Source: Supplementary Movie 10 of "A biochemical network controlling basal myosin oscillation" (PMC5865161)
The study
The authors film the basal side of follicle cells, the epithelium around the developing Drosophila egg, in dissected live egg chambers. They study how levels of the motor protein myosin II are regulated there, using genetics, live imaging, modelling and optogenetics.

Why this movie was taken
It is an optogenetic test of Flapwing (Flw), a catalytic subunit of myosin light-chain phosphatase. The representative follicle cell expresses LARIAT, a blue-light-induced trap designed to cluster GFP-type tagged proteins and so disturb their location and function. The 488 nm laser both images Flw-YFP and activates the trap, in pulses from the start of the movie. Left panel: merge, Flw-YFP green and MyoII-mCherry (myosin II light chain) red. Middle: Flw-YFP alone, grey. Right: MyoII-mCherry alone, grey. Confocal, basal focal plane about 1 µm beneath the basal surface; one frame every 30 s, clock 0' to 30' (minutes). Scale bar 5 µm. A separate movie shows cells without LARIAT.

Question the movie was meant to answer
During blue-light illumination, what happens to the distribution of Flw-YFP and to the level, pattern and timing of the myosin II signal?

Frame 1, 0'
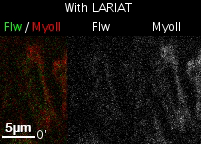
The follicle cell works as a small contractile sheet at its basal side, where bundles of actin and myosin II pull against junctions and the matrix around the egg chamber. Other work shows that kinases such as Rok phosphorylate the myosin light chain, promoting filament assembly and contraction. Myosin phosphatase, with Flw as a catalytic subunit, removes that phosphate so filaments can disassemble. In mid-oogenesis this balance lets basal myosin rise and fall over several minutes, squeezing the egg chamber's girth and helping it elongate.

LARIAT joins a light-sensitive cryptochrome module to an anti-GFP nanobody that also binds YFP, so blue light should pull Flw-YFP into clusters, away from its substrate. MyoII-mCherry should escape the trap and report the consequence. If Flw restrains myosin, myosin should build up or relax less completely.

At this first exposure the trap has no visible effect yet. Flw-YFP is weak and dispersed, without bright clusters, though a faint trace of it follows the main myosin band, so some phosphatase probably sits near its substrate. Myosin is already modestly assembled, in a slender oblique band widening into diffuse patches at both ends, with more signal along the neighbouring side. One frame cannot show whether this myosin is rising or falling.

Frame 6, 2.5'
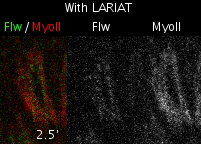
The follicle cell is now assembling myosin at its basal side. MyoII strengthens first at the lower end of the cell, then up the flank opposite the original band, which was faint at the start and by 2.5' carries the strongest signal. Together they form an elongated loop around a dimmer centre. The gain is local: the upper patch does not strengthen and the neighbouring cell's upper patch fades within the first minute, so a general rise in brightness or a simple focus change explains this poorly.

Flw-YFP also becomes easier to see, as two thin, grainy tracks along or just inside the myosin loop, but it has formed no large, bright clusters. In cultured fly cells LARIAT components cluster within 30 s of blue light and the clusters grow for about five minutes (PMC6406598), so small aggregates below this resolution may already be reducing phosphatase activity. An ordinary myosin upswing would look similar this early; whether myosin later relaxes will help separate the two.

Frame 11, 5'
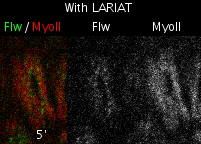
The follicle cell keeps adding myosin to its basal cortex, now by widening the network more than by brightening one spot. The strong patch low on the flank opposite the original band gives way, from about 3.5', to a broad sheet reaching up that flank. The original band thickens from about 4', and by 5' myosin has filled the lower part of the dim centre, leaving a shorter gap. Filaments are probably forming across more of the actin bundles faster than they disassemble. The gap could also shrink through contraction, but the cell's outer edge shows no clear inward pull.

Flw-YFP still traces a grainy loop along the inner side of the myosin, without large clusters, so any trapping is too fine to see here and some phosphatase remains near its substrate. Myosin also strengthens in the adjacent band beside this cell. Reduced Flw activity fits the rise, but an ordinary upswing still does too.

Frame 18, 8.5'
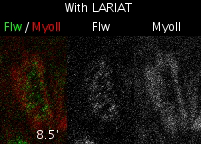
The follicle cell's myosin upswing ends and partly reverses. MyoII peaks at about 5.5' to 6', when it is dense on both flanks and across the lower middle of the cell, then fades from about 6.5'. By 8.5' the cell has lost roughly 40% of its peak signal above background: the band on one flank is thin, the sheet on the other is dimmer, and the central gap has reopened and lengthened. Filament disassembly now probably outpaces assembly, so dephosphorylation has not been abolished. This favours an ordinary oscillation for at least part of the first rise. The adjacent band fades too, although a patch at its lower end brightens by 8.5'.

Flw-YFP does not fall with myosin; its total signal in the cell hardly changes. It spreads from thin tracks into coarser grains across the centre and lower part, where myosin is sparse. These could be early LARIAT clusters drawing phosphatase off the bundles, or Flw present where filaments are being taken apart. A slightly deeper focal plane could also open the gap and expose interior Flw, so the drop in myosin needs confirming.

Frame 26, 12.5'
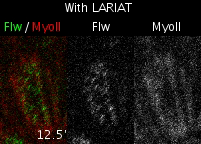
The follicle cell stays in a low-myosin phase, while Flw-YFP becomes more clearly punctate. The most convincing sign of clustering is one bright Flw focus low on the thin-banded flank, which persists from about 10' to 12.5', with a second below the central gap at 12' and 12.5'. Many weaker grains also begin to keep their place between frames, so they are unlikely to be noise alone. LARIAT is probably gathering phosphatase into small aggregates, but much Flw remains in a grainy oval inside the myosin loop, so trapping looks partial.

MyoII does not yet respond with a sustained rise. The upper end and broad flank strengthen slightly around 10' to 10.5', then become more diffuse; by 12.5' signal gathers at the lower end. The neighbours turn over out of step: the adjacent band peaks around 10' to 11' and weakens, while the neighbour at the lower corner gains myosin from about 10.5'. This cell's myosin may lag clustering, or enough phosphatase may remain active. The lasting gap makes a momentary focus slip less likely, though a sustained focal shift remains possible.

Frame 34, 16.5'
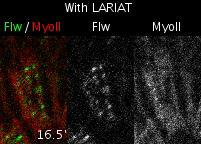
LARIAT now visibly traps much of the phosphatase, and myosin starts to build again. From 13' to 14' the grainy Flw oval resolves into about ten discrete foci with darker cytoplasm between them. Most keep their relative positions to 16.5', and the pair at the upper end brightens, as expected for growing, fairly immobile clusters rather than noise. The cell's total Flw signal stays level, so Flw is being regrouped rather than added. The neighbour at the lower corner forms bright Flw foci too. A faint haze of Flw remains, so trapping is still partial.

MyoII recovers after the clusters become distinct, though modestly, and remains below the first peak: it gathers high on the broad flank by 14', peaks there around 15', then extends down the flank and across the lower end, with small bright spots along the flank at 16.5'. Less free phosphatase probably lets phosphorylated filaments persist. The lower-corner neighbour, which also clusters Flw, gains myosin strongly by 16.5', as the same mechanism would predict. But the adjacent band, which shows little Flw clustering, strengthens from about 14' as well, so an ordinary, loosely shared oscillation remains possible.

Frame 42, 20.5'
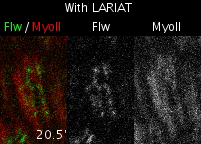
The follicle cell's modest second rise crests and wanes, then turns up again. MyoII is strongest overall between about 15' and 17'. The small bright spots on the broad flank disappear by about 18', the wide patch across the lower end narrows, and the opposite band turns faint from 18' to 19'. By 19.5' to 20' about half of the gain since 12.5' is gone, although the broad flank keeps a continuous oblique band and the cell stays above its earlier low. Filaments are therefore still being taken apart, probably by residual phosphatase. At 20.5' the broad flank firms up abruptly, which may begin a new pulse; a small sideways shift of the tissue half a minute earlier does not by itself explain the gain. The Flw-clustering lower neighbour peaks near 17' and the adjacent band's lower part near 18' to 18.5', so neighbouring cells also pulse.

Flw remains clustered, at an unchanged total signal. From 18' its foci dim and link into chains, but the neighbour's foci and the myosin texture soften over the same minutes. A small focal shift therefore probably accounts for much of the blur; real loosening of the clusters is not shown.

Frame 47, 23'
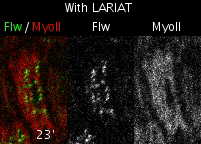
The follicle cell builds a third and broader myosin pulse, overtaking its earlier maxima by 23'. MyoII strengthens at the upper end from 21', spreads inward from the broad flank by 22', and by 23' also loads the lower end, leaving only a narrow gap beside the original band. Assembly is probably outpacing disassembly across many actin bundles, as expected if less phosphatase can reach them. The adjacent band, which shows little Flw clustering, weakens slightly over these minutes, while the Flw-clustering lower neighbour gains by 23'. That favours a response limited to cells with trapped Flw, although neighbouring cells can oscillate out of phase.

Flw remains in foci with a similar overall arrangement, which sharpen abruptly at 23' against dark cytoplasm. The neighbour's foci and the myosin network sharpen in the same half minute, so improved focus explains much of that step and exaggerates the last gain in myosin; the widening began earlier. The return of the foci at an unchanged total Flw signal argues against bleaching or release as the main cause of their dimming. Several foci now overlap the myosin sheet without an obvious local loss, consistent with clustered Flw being ineffective there.

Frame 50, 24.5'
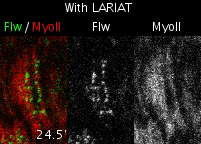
The follicle cell now concentrates its spread-out myosin on the broad flank, so the third pulse continues as a local build-up rather than further widening. At 23.5' MyoII still spans the upper end, both flanks and the lower end. The middle of the broad flank strengthens by 24' and becomes a dense, wide patch at 24.5', while the upper end thins and the central gap extends upward. Filaments are probably assembling or lasting longer mid-flank while others disassemble above. Contraction could also gather existing filaments, because the cell is now somewhat narrower across its middle, by roughly a tenth, than during the low-myosin phase at about 10'. The Flw-clustering lower neighbour gains myosin strongly too, while the adjacent band hardly changes.

Flw stays trapped: its two rows of foci and the pair near the lower end hold their arrangement while myosin shifts around them. Cluster position therefore does not simply set where myosin accumulates, and foci along the inner side of the dense patch cause no visible local loss. This suits a cell-wide shortage of effective phosphatase, with local activators perhaps choosing the site. The uneven changes make focus alone an unlikely cause.

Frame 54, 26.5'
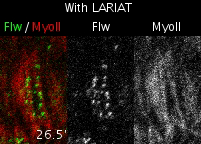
The follicle cell's third myosin pulse peaks and then partly eases. MyoII is densest on the mid broad flank at about 25' and the original band thickens by 25.5', giving the cell its highest myosin so far. From 26' the patch dims, and by 26.5' myosin lies more evenly along the whole broad flank, reaching back toward the upper end, while the original band slims again. About a fifth of the signal above background is lost in a minute, so filaments are still being taken apart or redistributed, probably through residual phosphatase. Even so, the cell remains above its first peak, which supports slowed or incomplete disassembly. This peak comes about ten minutes after the modest second one, so pulsing continues at a higher level rather than stopping. The lower neighbour dims in parallel, but the adjacent band strengthens modestly, so a general loss of signal is unlikely.

Flw remains trapped and becomes slightly more compact: its rows resolve into separate, coarser foci, and a single tight focus becomes distinct in the neighbour above. Its total signal is steady, so clusters are probably merging or tightening rather than drawing in new Flw, and the easing of myosin does not reflect visible release of phosphatase.

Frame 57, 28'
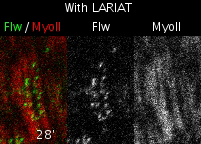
The follicle cell shifts its myosin load toward its lower end instead of shutting the network down. The mid-flank patch keeps thinning from 27' to 28', while MyoII strengthens along the lower broad flank. The lower part of the original band also thickens as its upper part fades. Filaments are probably being lost above while they assemble or persist below; sliding along the bundles is possible, but no distinct patch can be followed moving. Total myosin dips only slightly and at 28' still stands a little above the first peak, so this third pulse has relaxed much less fully than the first. The adjacent band fades, so some dimming could be shared, but the gain at the lower end argues against bleaching or focus as the whole cause.

Flw stays clustered but rearranges: two foci beside the broad flank fuse into a longer one by 27.5', while several beside the original band shrink and dim, and the lowest pair spreads into an arc by 28'. The image is slightly soft at 28', so some of the dimming may be optical. No diffuse Flw pool visibly returns.

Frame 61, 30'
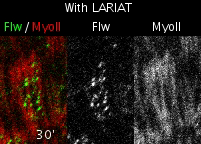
The follicle cell swings its myosin load back to its upper end, so the shift toward the lower end was only a passing phase. MyoII gathers there from 28.5' and forms a broad patch by 29.5' to 30', while the lower broad flank dims and the original band loses its lower part. Between the two ends, myosin thins into narrow parallel strands, probably individual actin bundles. Opposite changes at the two ends suggest local assembly and disassembly, though a tilt in focus could contribute.

Flw stays in compact foci. They look sharper from 28.5', but the neighbours' foci and the myosin strands sharpen in the same frame, so this is largely focus; the lowest arc dims, and no diffuse pool visibly returns. Myosin has not returned to a low level since the pulse that began at about 20', which supports the idea that trapped phosphatase hinders relaxation while activators still move myosin around. Residual Flw probably permits this turnover. From 28.5' myosin also climbs steeply in the Flw-clustering lower neighbour, but the adjacent band's lower part brightens at 30' too, so this cell alone cannot exclude ordinary oscillation; the cells without LARIAT are the needed comparison.

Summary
Basal myosin II in a follicle cell reflects a balance: kinases such as Rok promote filament assembly on actin bundles, while Flw-containing phosphatase promotes disassembly. LARIAT should shift this balance by clustering Flw-YFP. At 0', Flw was faint and dispersed and MyoII formed a slender band with diffuse ends. MyoII then rose around the cell margin, peaked at about 5.5' to 6', and lost roughly 40% of its signal above background by 8.5', so disassembly still worked while trapping was incomplete. Flw became grainy by 8.5', showed a persistent focus from about 10', and resolved into about ten foci at 13' to 14'. MyoII made a modest second rise, strongest at 15' to 17', that had lost about half its gain by 19.5' to 20'. A third pulse began near 20.5', broadened by 23', and became the strongest of the movie mid-flank at 25' to 25.5'. It eased by 28' only to about the first peak's level, while myosin moved to the lower and then the upper end by 30'. Flw foci kept a steady total signal; their blurring at 18' to 22.5' and sharpening at 23' were shared by a neighbour's foci, so focus explains much of both.

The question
Flw-YFP goes from a weak, dispersed signal (0') through grains (8.5') to discrete clusters (13' to 14', clearest at 24.5' and 30'). The movie shows this clearly, and in the matching movie without LARIAT Flw stays diffuse under blue light, so light alone does not cluster it. MyoII keeps pulsing, with peaks about ten minutes apart (about 5.5', 15' to 17', 25.5'), and its level climbs: the third peak is the highest, and the low point after each peak is higher than the last. Without LARIAT, myosin peaks at about 1', 9' and 15.5' and falls back to similar lows each time, with a tighter, shared rhythm across the cell. Trapping therefore goes with higher, less fully relaxed myosin whose dense region moves between flank and ends, but not with an end to oscillation. Cause is only partly settled: the first rise precedes obvious clusters, the strong gain comes some seven minutes or more after them, myosin also rises in neighbouring cells, and each condition is one cell. Other work supports the direction: loss of flw raises basal myosin and makes its pulse timing variable (PMC4759631).

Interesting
First, myosin's densest region moves from mid-flank (24.5') to the upper end (30') while Flw stays clustered. Local activators such as Rho1 and Rok may choose the site, with phosphatase limiting persistence. I am fairly sure of the shift, less of the cause; imaging a Rho1 or Rok reporter with MyoII during trapping would test it.

Second, the lower neighbour, which also clusters Flw, gains myosin strongly from 10.5' to 17' and again by 24.5' and 30', while the adjacent band with little Flw clustering gains less. This suggests a response in the cells where Flw is trapped. Confidence is moderate to low, because that neighbour is cut off by the frame; measuring many trapped and untrapped cells in one mosaic tissue would test it.

Third, Flw foci form rows or an oval inside the myosin loop, and some overlap dense myosin without visible local loss (23' to 24.5'). Untrapped Flw also lies mainly inside the loop in the cell without LARIAT, so clusters probably form where Flw normally sits, perhaps through its targeting subunit Mbs, and may then be unable to reach their substrate. Confidence is low, because overlap in one plane does not prove contact; phospho-myosin staining, z-stacks and release of the clusters in the dark would help.

